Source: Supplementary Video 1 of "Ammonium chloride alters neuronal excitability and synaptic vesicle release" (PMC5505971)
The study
High-concentration ammonium chloride (NH4Cl) is routinely used to neutralise acidic compartments when imaging pH-sensitive fluorescent proteins. The authors test whether NH4Cl itself affects membrane potential, intracellular calcium and synaptic vesicles in primary rat hippocampal cultures (12-18 days in vitro).

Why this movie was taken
It is the calcium part of the work. Cells were preloaded with Fluo-4-AM, a calcium indicator (brighter when calcium rises), shown here in greyscale in a single widefield panel. Glutamate receptor blockers (NBQX, D-AP5) were present. The bath was perfused with normal Tyrode's solution (about 1 min baseline), then 5, 10 and 50 mM NH4Cl (about 5 min each), then normal Tyrode's again (5 min); full bath exchange takes up to 30 s. The printed label gives time in seconds and the solution; '4K' is probably normal Tyrode's (4 mM KCl). One image every 5 s, 0 to 1260 s. Scale bar 30 µm.

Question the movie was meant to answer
Does Fluo-4 fluorescence in these neurons change during NH4Cl application and washout, and if so when, where and for how long?

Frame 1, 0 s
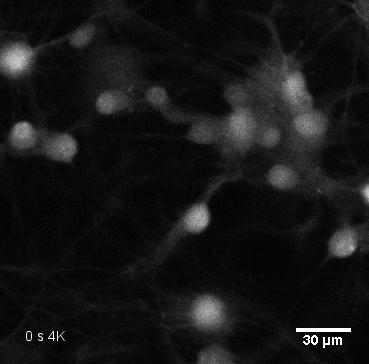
This is a network of cultured rat hippocampal cells: rounded somata, probably mostly neurons, some crowded into a cluster, linked by dendrites and thin axons. Such neurons hold cytosolic calcium near 100 nM by pumping it out of the cell and into the ER, against a huge inward gradient. Depolarisation opens voltage-gated calcium channels and lets it in. NBQX and D-AP5 block AMPA/kainate and NMDA receptors, so glutamatergic excitation should not spread from cell to cell, and any response should arise more directly in each neuron.

NH4Cl could disturb this balance in several ways. NH3 crosses membranes and takes up protons, alkalinising cytosol and acidic organelles, while NH4+ can pass through potassium channels and might depolarise the cell. Calcium could then enter through channels or leave internal stores, and washout should swing cytosolic pH toward acid.

At 0 s, in normal Tyrode's, the neurons appear to be at rest: Fluo-4 is moderate in the somata and faint in the neurites. The somata differ almost threefold in brightness, the large upper-left one being the brightest of the whole somata, but this need not mean different calcium levels, since dye loading, cell thickness and focus also set single-wavelength brightness. One frame cannot exclude spontaneous activity, so each cell's own baseline is the reference.

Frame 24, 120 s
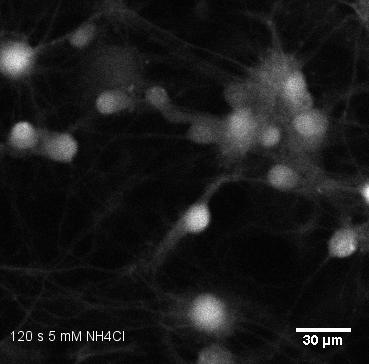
The neurons hold their calcium steady through the baseline and for about the first 40 s of 5 mM NH4Cl; then, from 110 s, the whole network starts to gain Fluo-4 signal together. By 120 s the thin neurites show it best, some up by about half: processes that were barely visible now stand out, including those beyond the thick dendrite of the central neuron. The somata are rising too, every one of them: most by roughly 10-25%, and the small soma in the cluster by about 40%.

If this is calcium, weak depolarisation by NH4+ is probably opening voltage-gated channels or triggering some spikes. Thin processes have much membrane for little cytosol, so the same influx raises their calcium more than a soma's; in other cultured hippocampal neurons, depolarisation-evoked calcium also rises faster in dendrites than elsewhere in the cell (PMC9795003). With glutamate receptors blocked, the shared onset fits a bath stimulus reaching all cells at once, the delay being mostly solution exchange. Alkalinisation affecting the dye or stores remains possible. Whether this is a brief transient or a sustained rise is still open.

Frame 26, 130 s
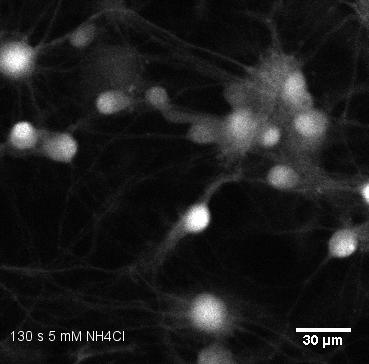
Nearly all the neurons are now raising calcium in the soma as well as in their processes, so the response is growing rather than fading after about 65 s in 5 mM NH4Cl. Since 120 s the central neuron's soma has climbed to near the top of the display range, the small soma in the cluster has almost doubled over its baseline, and the left pair, the teardrop-shaped soma, the soma below the cluster and the far lower-right neuron have gained about half. The slowest, at the cluster's upper edge and the small upper-left soma, are up by about a fifth. The long neurite bundle running toward the cluster also stands out more.

The cells therefore start together and differ mainly in how steeply they climb. Probably the bath depolarises every cell, and the more excitable or smaller ones load fastest as voltage-gated calcium channels open or spikes fire and entry outpaces extrusion. Slower cells might have different channels or resting potentials, or be glia. A shared start alone cannot exclude a pH effect on the dye or store release, but rises this large and this unequal make a pure dye effect unlikely.

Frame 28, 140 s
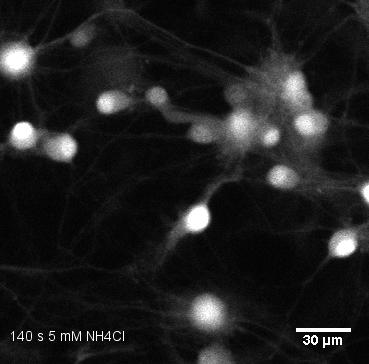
Calcium is now building up steeply in nearly all the somata while the first thin neurites begin to lose it. Over two successive 5 s steps the central and upper-left somata reach the top of the display range, the paired somata and the right-hand cells of the cluster brighten clearly, and the fine processes below and to the left of the central neuron grow fainter. The long bundle running to the cluster and the dendrites of the upper-left neuron hold their signal, so the neurites do not all turn at once.

This order suits a bout of calcium entry that is easing in some processes: thin neurites, with much membrane per volume, probably clear calcium quickly, whereas the bulky soma fills and empties slowly. In several somata a rounded, off-centre region brightens most; it may be the nucleus, where Fluo-4 often reads brighter and calcium arrives by diffusion.

The somata still differ in pace: the cells at the cluster's left edge have about doubled, while the small upper-left soma is up by only about 30%.

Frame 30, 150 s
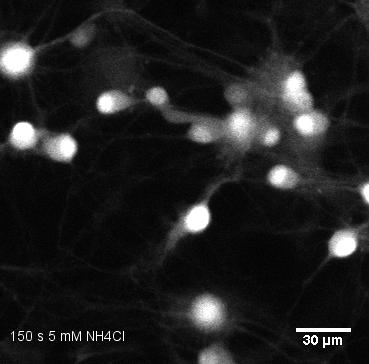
The somata are still accumulating calcium while the thin neurites keep losing it, so the two compartments are now moving in opposite directions. Over both 5 s steps the right-hand cells of the cluster, the soma just below it and the neuron at the far lower right brighten further, some reaching the display ceiling, while the long processes at lower left fade further. The small cluster soma, an early responder, has levelled off or dipped slightly. The central and upper-left somata are too saturated to show whether they have peaked.

At 140 s I suggested entry was easing and the somata were lagging; their continued rise now makes that less likely for the cell bodies. Calcium spreads across a soma within seconds, so probably influx or store release there still exceeds clearance, with the bright off-centre regions perhaps nuclei filling from it. However, focus drifting up from the neurite layer toward the taller somata could exaggerate both trends.

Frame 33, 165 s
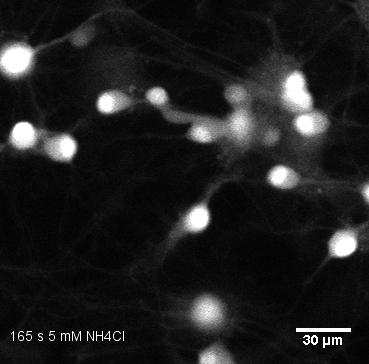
Individual neurons are now parting company: the small cluster soma, one of the early responders, sheds most of its calcium signal while some neighbours are still gaining, all in 5 mM NH4Cl. It holds nearly steady to 155 s, then drops steeply by 160 s and further by 165 s. Its entry has probably stopped abruptly, perhaps because spiking ceased or calcium channels inactivated, letting pumps and exchangers empty a small cell within seconds. Two other early risers, the bottom soma and the broad soma in the middle of the cluster, are also past their peaks and falling more gently.

The middle right-hand cluster cell meanwhile climbs to the display ceiling, the soma at the cluster's left edge rises to more than three times its baseline, and the one at the upper edge to more than twice. The central neuron's soma begins to come off saturation, suggesting that it is past its peak, and the thin neurites fade across the field.

Opposite changes in neighbouring cells are hard to explain by a uniform pH effect on Fluo-4 or focus drift alone, and favour cell-by-cell calcium handling. Whether the other somata will recover before washout is still open.

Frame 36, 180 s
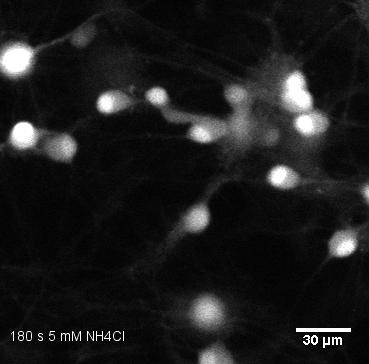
More somata are now clearing their calcium while still bathed in 5 mM NH4Cl, so recovery can begin without washout. The right-hand cell of the left pair, the central neuron and the broad soma in the middle of the cluster decline stepwise over these 15 s, and the small cluster soma is already back at its baseline. The far lower-right neuron also leaves saturation. In the paired cell, the bright off-centre region, perhaps the nucleus, and the surrounding cytoplasm fall together.

In these cells extrusion by pumps and exchangers, together with uptake into stores, now probably outpaces entry. Spiking may have stopped, through calcium-activated potassium channels or sodium-channel inactivation, or calcium channels may have inactivated. These intact cells fading gradually make dye leakage an unlikely general explanation.

Recovery remains cell by cell: the paired cell's neighbour, the upper-left neuron and the middle and lower right-hand cluster cells stay saturated, which could hide a partial fall. The soma at the cluster's left edge stays on its peak and the one at its upper edge is only now reaching its own.

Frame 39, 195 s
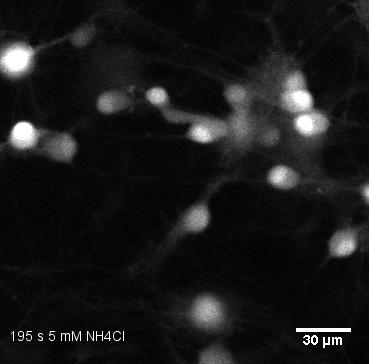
Recovery is spreading to more neurons under continued 5 mM NH4Cl, and each keeps its own schedule. The teardrop-shaped soma between the left pair and the cluster loses Fluo-4 signal at every 5 s step, and its bright end, perhaps the nucleus, fades along with the cytoplasm. The uppermost right-hand cluster cell leaves the display ceiling mainly after 185 s, while the cell touching it stays much brighter. The soma just below the cluster, the far lower-right neuron and the soma at the bottom edge also decline.

The fall over 10-15 s fits clearance overtaking entry throughout these cell bodies. In other neurons, mitochondria absorb large calcium loads and release them slowly, so load size might help set when each cell recovers. The contrast between touching cells suggests little calcium equalises between them.

The upper-left neuron and the left member of the pair remain saturated: entry may persist there, or clipping may conceal an early decline.

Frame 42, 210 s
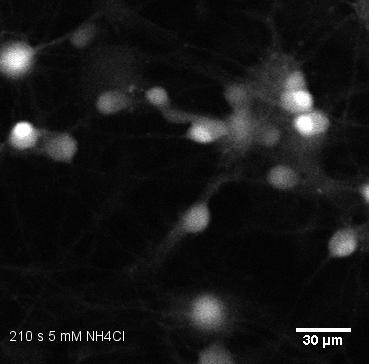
The last two saturated neurons on the left now join the recovery, still in 5 mM NH4Cl, so even the longest-held somatic responses there are ending without washout. In the left member of the pair, the surrounding cytoplasm dims first while an off-centre region, perhaps the nucleus, stays near the display ceiling. In other hippocampal neurons calcium crosses the nuclear envelope freely (PMC1950097), so brighter nuclear Fluo-4 and clipping probably explain much of this lag. The upper-left soma declines too.

The soma just below the cluster clears fastest: most of its fall comes by 200 s, then it slows close to its starting level. Such a steep-then-slow course suggests that entry stopped abruptly and that clearance slowed as calcium fell.

The central neuron keeps falling slowly and is now about 15% below its own starting Fluo-4 level, rather than held above rest. Calcium may be drawn lower than before by strong extrusion or by cytosolic buffers binding more of it at alkaline pH; dye loss or bleaching is less likely to be the whole cause, since the signal hardly changed over the first 100 s. The middle and lower right-hand cluster cells remain saturated, so recovery is still staggered between neighbours.

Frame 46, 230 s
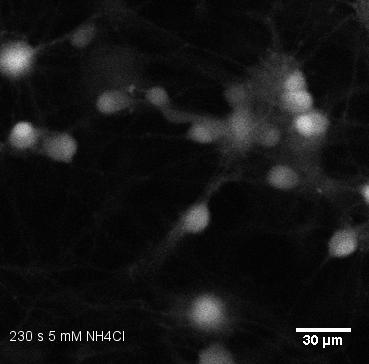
The slowest-recovering neurons are now clearing their calcium too, still in 5 mM NH4Cl. The soma at the cluster's left edge, which started with the others but reached half its rise only by about 145 s and held its peak to about 195 s, loses Fluo-4 signal step by step. Its bright end, perhaps the nucleus, is still distinct. A slower rise followed by a late fall suggests each neuron runs its own transient, with entry shutting off some time after it begins, rather than the bath ending all responses at once.

The middle right-hand cluster cell leaves saturation, mostly after 220 s. Its lower neighbour, the last holdout, starts to dim. In the left member of the pair, the bright region now falls as well, after its cytoplasm.

The early responders have nearly finished but not stopped: the central and far lower-right neurons lose a further 5-10%, and the central one is now about a fifth below its starting level. The baseline before NH4Cl was nearly flat, so steady bleaching is unlikely to explain this undershoot; a real fall in free calcium below rest, or a change in the cytosol that lowers the dye signal, fits better.

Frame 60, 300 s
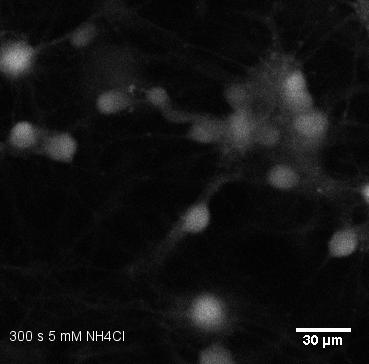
The last high-calcium neurons finish clearing, and the network settles into a quiet state although 5 mM NH4Cl is still present. The lower right-hand cluster cell, the final holdout, loses most of its Fluo-4 signal by about 250 s and then declines only slowly. Its bright off-centre region, perhaps the nucleus, blends into the cytoplasm, and so does the bright end of the soma at the cluster's left edge. The middle right-hand cell also falls mainly in the first 10 s. The left member of the pair fades more gently.

From about 265 s the somata change little and none starts a second transient. A transient response to a continuing stimulus suggests adaptation: probably spiking stopped or calcium channels inactivated, while pumps and exchangers caught up.

Most cells do not stop at their starting level. By 300 s the typical soma sits about 10% below it, the small cluster soma and the central neuron about 30% below, while several late responders have just reached baseline. An undershoot larger in some cells than in others probably reflects calcium held below rest, perhaps by stimulated pumps or by buffers that bind more calcium in an alkaline cytosol, though some dye loss could contribute.

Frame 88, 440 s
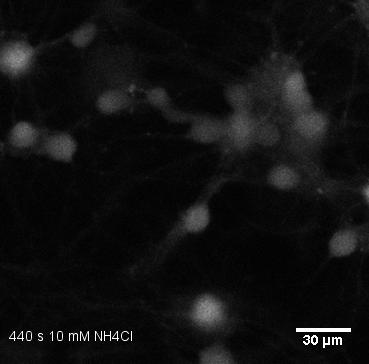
The neurons meet the step from 5 to 10 mM NH4Cl with a fall in Fluo-4 and no second transient. They fade only slowly until about 415 s; then, some 55-65 s after the label changes at 365 s, a delay close to that of the 5 mM response, almost all dim together. By 440 s most somata have lost another 10-15% in about 20 s, including the left pair, the central neuron, the soma below the cluster and the right-hand cluster cells. The bottom soma falls less, the small upper-left soma hardly at all, and the thin neurites stay faint.

So abrupt a shared fall suggests the stronger solution arriving, not bleaching or leftover clearance. Proton uptake by NH3 should free binding sites on cytosolic proteins, which would then bind more calcium; in cultured astrocytes whose stores had been emptied, NH4Cl lowered calcium in this way (PMC5414667). Uptake of NH4Cl with water could instead dilute the dye slightly.

The missing transient suggests that the sodium or calcium channels used earlier are still inactivated, that the extra depolarisation is small because NH4+ passes through potassium channels less readily than K+, or that stores emptied by the first response have not refilled. A later response is still possible.

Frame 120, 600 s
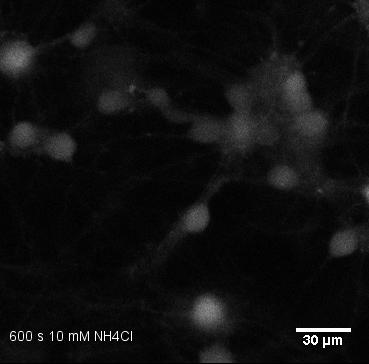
The neurons stay quiet through at least 235 s in 10 mM NH4Cl, so the late response I left open at 440 s does not appear. The shared fall seen at 440 s runs on until about 480 s, leaving the typical soma at about two-thirds of its starting Fluo-4 signal, and then it stops: from 500 to 600 s the somata hold almost flat. No soma repeats the tens-of-seconds rise seen in 5 mM, and the thin neurites stay faint. The bottom soma and the small upper-left soma fall least.

A step to a new, steady level fits a bath-driven shift, such as calcium bound more tightly in an alkaline cytosol or a diluted dye, better than bleaching or dye loss, which should have continued through the plateau.

Whatever ended the first transients still holds at twice the dose. Channel inactivation or a raised spike threshold would do this, as would depleted stores if they supplied the first rise. The somata keep their shape and still retain dye, so widespread cell rupture is an unlikely reason for the silence.

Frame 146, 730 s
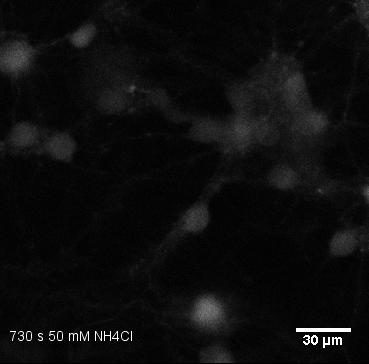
The neurons stay quiet through the end of 10 mM and about the first 45 s after the label changes to 50 mM NH4Cl. Then, between 710 and 730 s, nearly all lose about a third of their remaining Fluo-4 signal together. The left pair, the teardrop-shaped soma, the soma below the cluster and the central neuron fall alike, the right-hand cluster cells slightly more or less, and the bottom soma only about 12%. The thin neurites dim too. The bright off-centre regions, perhaps nuclei, nearly merge with their cytoplasm.

This repeats, more strongly, the step fall in 10 mM, again after the solution-exchange delay, so it grows with the NH4Cl step. Alkalinisation may be making cytosolic buffers bind more calcium. Alternatively, NH4Cl entry could draw in water and dilute the dye, though no clear swelling is visible in the central soma.

One cell goes the other way: the small upper-left soma starts to brighten from about 720 s while all its neighbours dim. An exception in the same bath and focal plane means its own calcium is probably rising, perhaps because it is another cell type or is less inactivated than the others.

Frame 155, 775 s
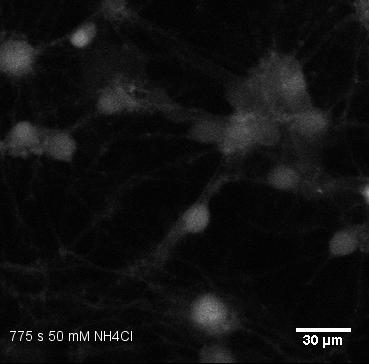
Calcium is now rising again across the network, the first clear rise since 5 mM NH4Cl. The small upper-left soma leads: it climbs steadily from its start at 720 s and by 775 s is about half as bright again as at the beginning of the movie. The other neurons stay at their lowered level until about 745 s. Thin neurites at the lower left and the cytoplasm around the left pair then brighten faintly by 755-765 s, and the largest gains follow by 775 s. The teardrop-shaped soma, the left member of the pair and the central neuron's dendrites gain clearly. The right-hand cluster cells and the soma below them gain less and remain below their 10 mM level.

Neurites and somata brightening together makes focus drift an unlikely sole cause. NH4+ at 50 mM probably depolarises the membrane enough to open high-voltage-activated calcium channels directly, even if sodium channels are inactivated. The silence in 10 mM was therefore not permanent loss of responsiveness. Store release remains possible. Because most cells have so far only regained about the level they held before the dip, fading alkalinisation could explain part of the recovery, but not the small upper-left soma.

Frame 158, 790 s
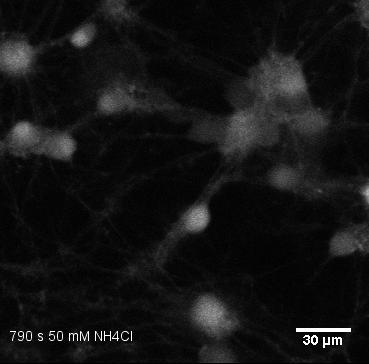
The neurons keep accumulating calcium in 50 mM NH4Cl, and the rise is now strong in selected cell bodies. The right member of the left pair, which lagged its neighbour at 775 s, brightens clearly by 780-785 s, and its bright off-centre region, perhaps the nucleus, becomes distinct again. The central soma climbs step by step, by about half in 15 s, and the uppermost right-hand cluster cell joins in. Its middle and lower neighbours and the soma below the cluster, all strong responders in 5 mM, gain only about 10-25% and stay well below their starting levels. The small upper-left soma, far above its own, is levelling off.

This selectivity argues against fading alkalinisation as the main cause, since that should restore the dye signal more evenly. Probably depolarisation sustains calcium entry at a rate just above clearance, unlike the steep, saturating rises in 5 mM: even the central soma is still slightly below its starting brightness. Cells that stay low may have more inactivated channels or stronger extrusion.

Thin processes brighten almost everywhere, above the cluster, around the pair and at the lower left, so neurites and somata are still moving in the same direction.

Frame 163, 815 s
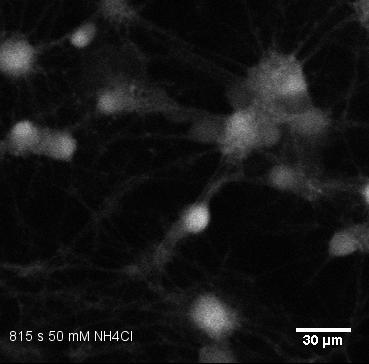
The neurons are still gaining calcium in 50 mM NH4Cl, and the rise now reaches the broad soma in the middle of the cluster. That cell climbs over successive 5 s steps, mostly by about 805 s, then slows. Its rounded upper part, perhaps the nucleus, becomes distinct again. The central soma gains about 30% by 805 s and then levels off slightly above its starting brightness; the uppermost right-hand cluster cell also gains nearly 30%, and the left pair about 10%. No soma here flares to the display ceiling as many did in 5 mM.

A rise that flattens without collapsing suggests clearance is catching up with a weak, sustained entry, probably through the few calcium channels still available at the depolarised potential. The soma below the cluster and the middle and lower right-hand cluster cells remain well below their starting levels, so the response is still selective.

Thin processes keep brightening, both those fanning out above the cluster and those at the lower left. As their rise accompanies that of the somata, calcium entry along the whole neuron explains it better than a focus shift.

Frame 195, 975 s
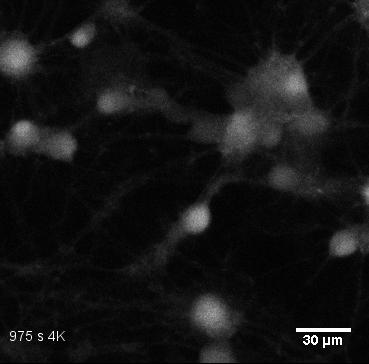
The neurons keep much of their raised calcium through the rest of 50 mM NH4Cl, and they drift apart slowly, with no new flares. Thin processes at the lower left and around the central neuron's thick dendrite lose about a third to nearly half of their gain, much of this by 870-895 s. The central soma, the right member of the left pair and the broad cluster soma dim gradually, the central one giving back about a quarter of its rise. The upper-left neuron, the uppermost right-hand cluster cell and the lower right-hand cell hold nearly steady, while the far lower-right neuron, the middle right-hand cluster cell and the bottom-edge soma still brighten by roughly a fifth.

Such unequal courses argue against bleaching as the main cause. Partial inactivation of calcium channels, with pumps and exchangers gaining on the remaining entry, would explain the falling cells. In the slowly rising ones, entry may still exceed clearance, or a cytosol slowly re-acidified by NH4+ entry may release bound calcium.

Normal Tyrode's is labelled from 965 s, with no abrupt calcium change by 975 s. Earlier solution changes took over 40 s to act, so this cannot yet rule out a response to repolarisation or to the acidification expected as NH3 leaves.

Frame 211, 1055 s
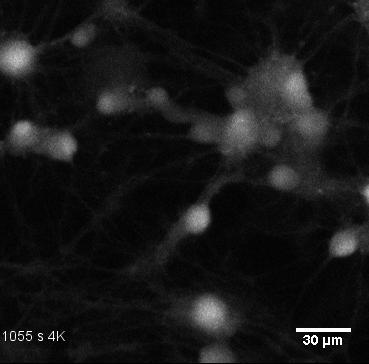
The neurons respond to washout with a shared Fluo-4 rise that begins about 60 s after the change to normal Tyrode's, close to the delay seen at each earlier solution change. Until about 1020 s the somata hold steady or dim slightly, the central soma and the thin neurites losing about a tenth. Then, between 1025 and 1055 s, nearly all cells brighten. The soma below the cluster and the middle and lower right-hand cluster cells, which had stayed low in 50 mM, gain 40-60%, and the small rounded somata at the cluster's left and upper edges and on the process leading to it emerge again.

The small dip fits repolarisation closing calcium channels. As NH3 then leaves, trapped protons should acidify the cytosol and displace calcium from its buffers; in cultured astrocytes NH4Cl removal raises calcium this way, even with stores emptied (PMC5414667). Reversal of swelling could also concentrate the dye.

The small upper-left soma again moves opposite to its neighbours, falling from about 1015 s and back near its starting level by 1055 s. Its loss probably means the depolarisation that loaded it has ended. One cell falling while the rest rise makes a uniform focus or dye effect an unlikely sole cause.

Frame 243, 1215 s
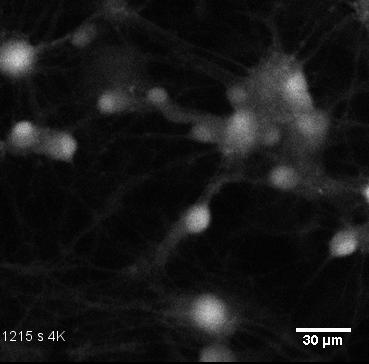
The neurons complete their washout rise and then settle into a steady state. The gain seen by 1055 s continues to about 1100 s, when the typical soma stands some 15% above its level at the start of the movie; from there to 1215 s it eases only slightly, with no renewed flare in normal Tyrode's. The middle right-hand cluster cell and the small rounded somata at the cluster's left side end highest, about 20-30% above their start, while the central neuron, the left member of the pair and the upper-left neuron return almost exactly to theirs.

Cells that regain their original brightness cannot have lost much dye or bleached much, so the low signal during 10 and 50 mM was reversible, as buffer binding or dilution would be. The slight overshoot fits calcium released from buffers, or a remaining acid load, which acid extruders may be correcting; Fluo-4 alone cannot show pH. Calcium entry and clearance are probably near balance again, with repolarisation keeping most voltage-gated channels closed.

The small upper-left soma drifts down to slightly below its starting level and stays there.

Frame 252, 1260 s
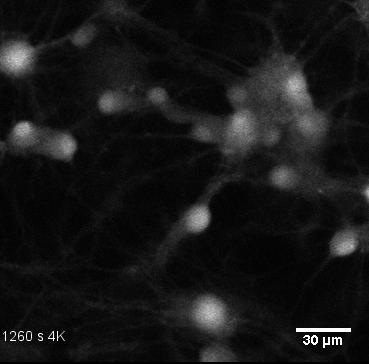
The neurons end the recording in the same quiet state: through the last 45 s of normal Tyrode's, no soma starts a new calcium transient and Fluo-4 changes are no larger than a faint, shared dimming of a few percent. The right-hand cluster cells, the soma below them and the central neuron keep most of their signals, at or around their starting levels, so entry and clearance probably remain balanced. The small upper-left soma no longer fades and even regains a little, which suggests that it has not been leaking dye.

Across the movie, these neurons gave their strongest response in 5 mM NH4Cl, as transients that started together and ended one by one without washout, most falling below their starting level. In 10 mM they dimmed together with no transient, in 50 mM they dimmed again and then rose partly and unevenly, and on washout nearly all recovered to about their starting brightness or slightly above. Because the doses came in sequence, adaptation probably hides the true dose dependence. Fluo-4 alone cannot separate channel entry from store release, or fully exclude pH and volume effects on the shared changes.

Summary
Cultured hippocampal neurons hold cytosolic calcium low by balancing entry against extrusion and storage. With AMPA/kainate and NMDA receptors blocked, these cells stayed at baseline until about 40 s after the label changed to 5 mM NH4Cl (65 s). From 110 s neurites and somata rose together; neurites gained first in proportion and some peaked by 130 s, while somata peaked at 145-185 s. Each soma recovered on its own schedule, and all were quiet by about 265-300 s, still in NH4Cl, most of them below their starting level. NH4+ depolarisation probably opened calcium channels until spiking stopped or channels inactivated; store release is not excluded.

In 10 mM (label 365 s) there were no new transients; nearly all somata dimmed together (about 420-480 s) to about two-thirds of their start, then held flat. In 50 mM (label about 665 s), nearly all fell by another third (710-730 s), then rose unevenly in neurites and somata (745-825 s), mostly to no more than their starting level, and lost only part of this by 975 s. After return to Tyrode's (965 s), nearly all brightened (1025-1100 s) to about their starting level or up to 30% above, and held to 1260 s. That full return argues against bleaching or dye loss as the cause of the dimming.

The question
Yes, Fluo-4 changes, and the movie answers when and where clearly but why only partly. The largest change is in 5 mM: 110-185 s shows the shared rise, and half-recovery times spread from about 155 to 225 s. In 10 mM the frames from 420 to 480 s show a shared fall and no flare. Frames from 710 to 825 s show a deeper fall and a partial, selective rise in 50 mM, much of it still present at 975 s. Frames from 1025 to 1100 s show the washout rise. Each change follows its label by about 40-60 s, mostly solution exchange. One sequential recording cannot give dose dependence, and single-wavelength Fluo-4 cannot exclude pH or volume effects on the shared changes.

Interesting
The small upper-left soma runs opposite to its neighbours in 50 mM and on washout. It joins the 5 mM rise weakly (peak about 30% at 145 s), brightens from 720 s while the others dim, reaches about 1.7 times its start by 790 s, and falls back between 1015 and 1065 s as the others rise. It may be another cell type, perhaps glial. The pattern is sure, its identity is not. Test with cell-type staining after imaging.

Rounded bright regions, probably nuclei, stand out in 5 mM, lose contrast in 10 mM, nearly merge with their cytoplasm at the bottom of the 50 mM dip (730-750 s), and in the left pair and teardrop cell are distinct again by about 800 s. Reversible swelling, organelle dye or a changed nuclear-cytoplasmic balance could explain this; moderately sure. Test with confocal stacks, a nuclear marker and a volume dye.

At 10 mM the strong 5 mM response was not just lost but replaced by a shared, reversible fall, deeper at 50 mM and undone on washout. Two processes may overlap: a calcium transient that adapts, and a graded lowering of free calcium as alkaline buffers bind more of it. In cultured astrocytes NH4Cl lowers calcium once stores are empty, and its removal raises it (PMC5414667). Moderately sure; dye dilution is the main alternative. Test by giving 10 mM first, with a pH dye, a ratiometric calcium dye, voltage recording, and channel or store blockers.

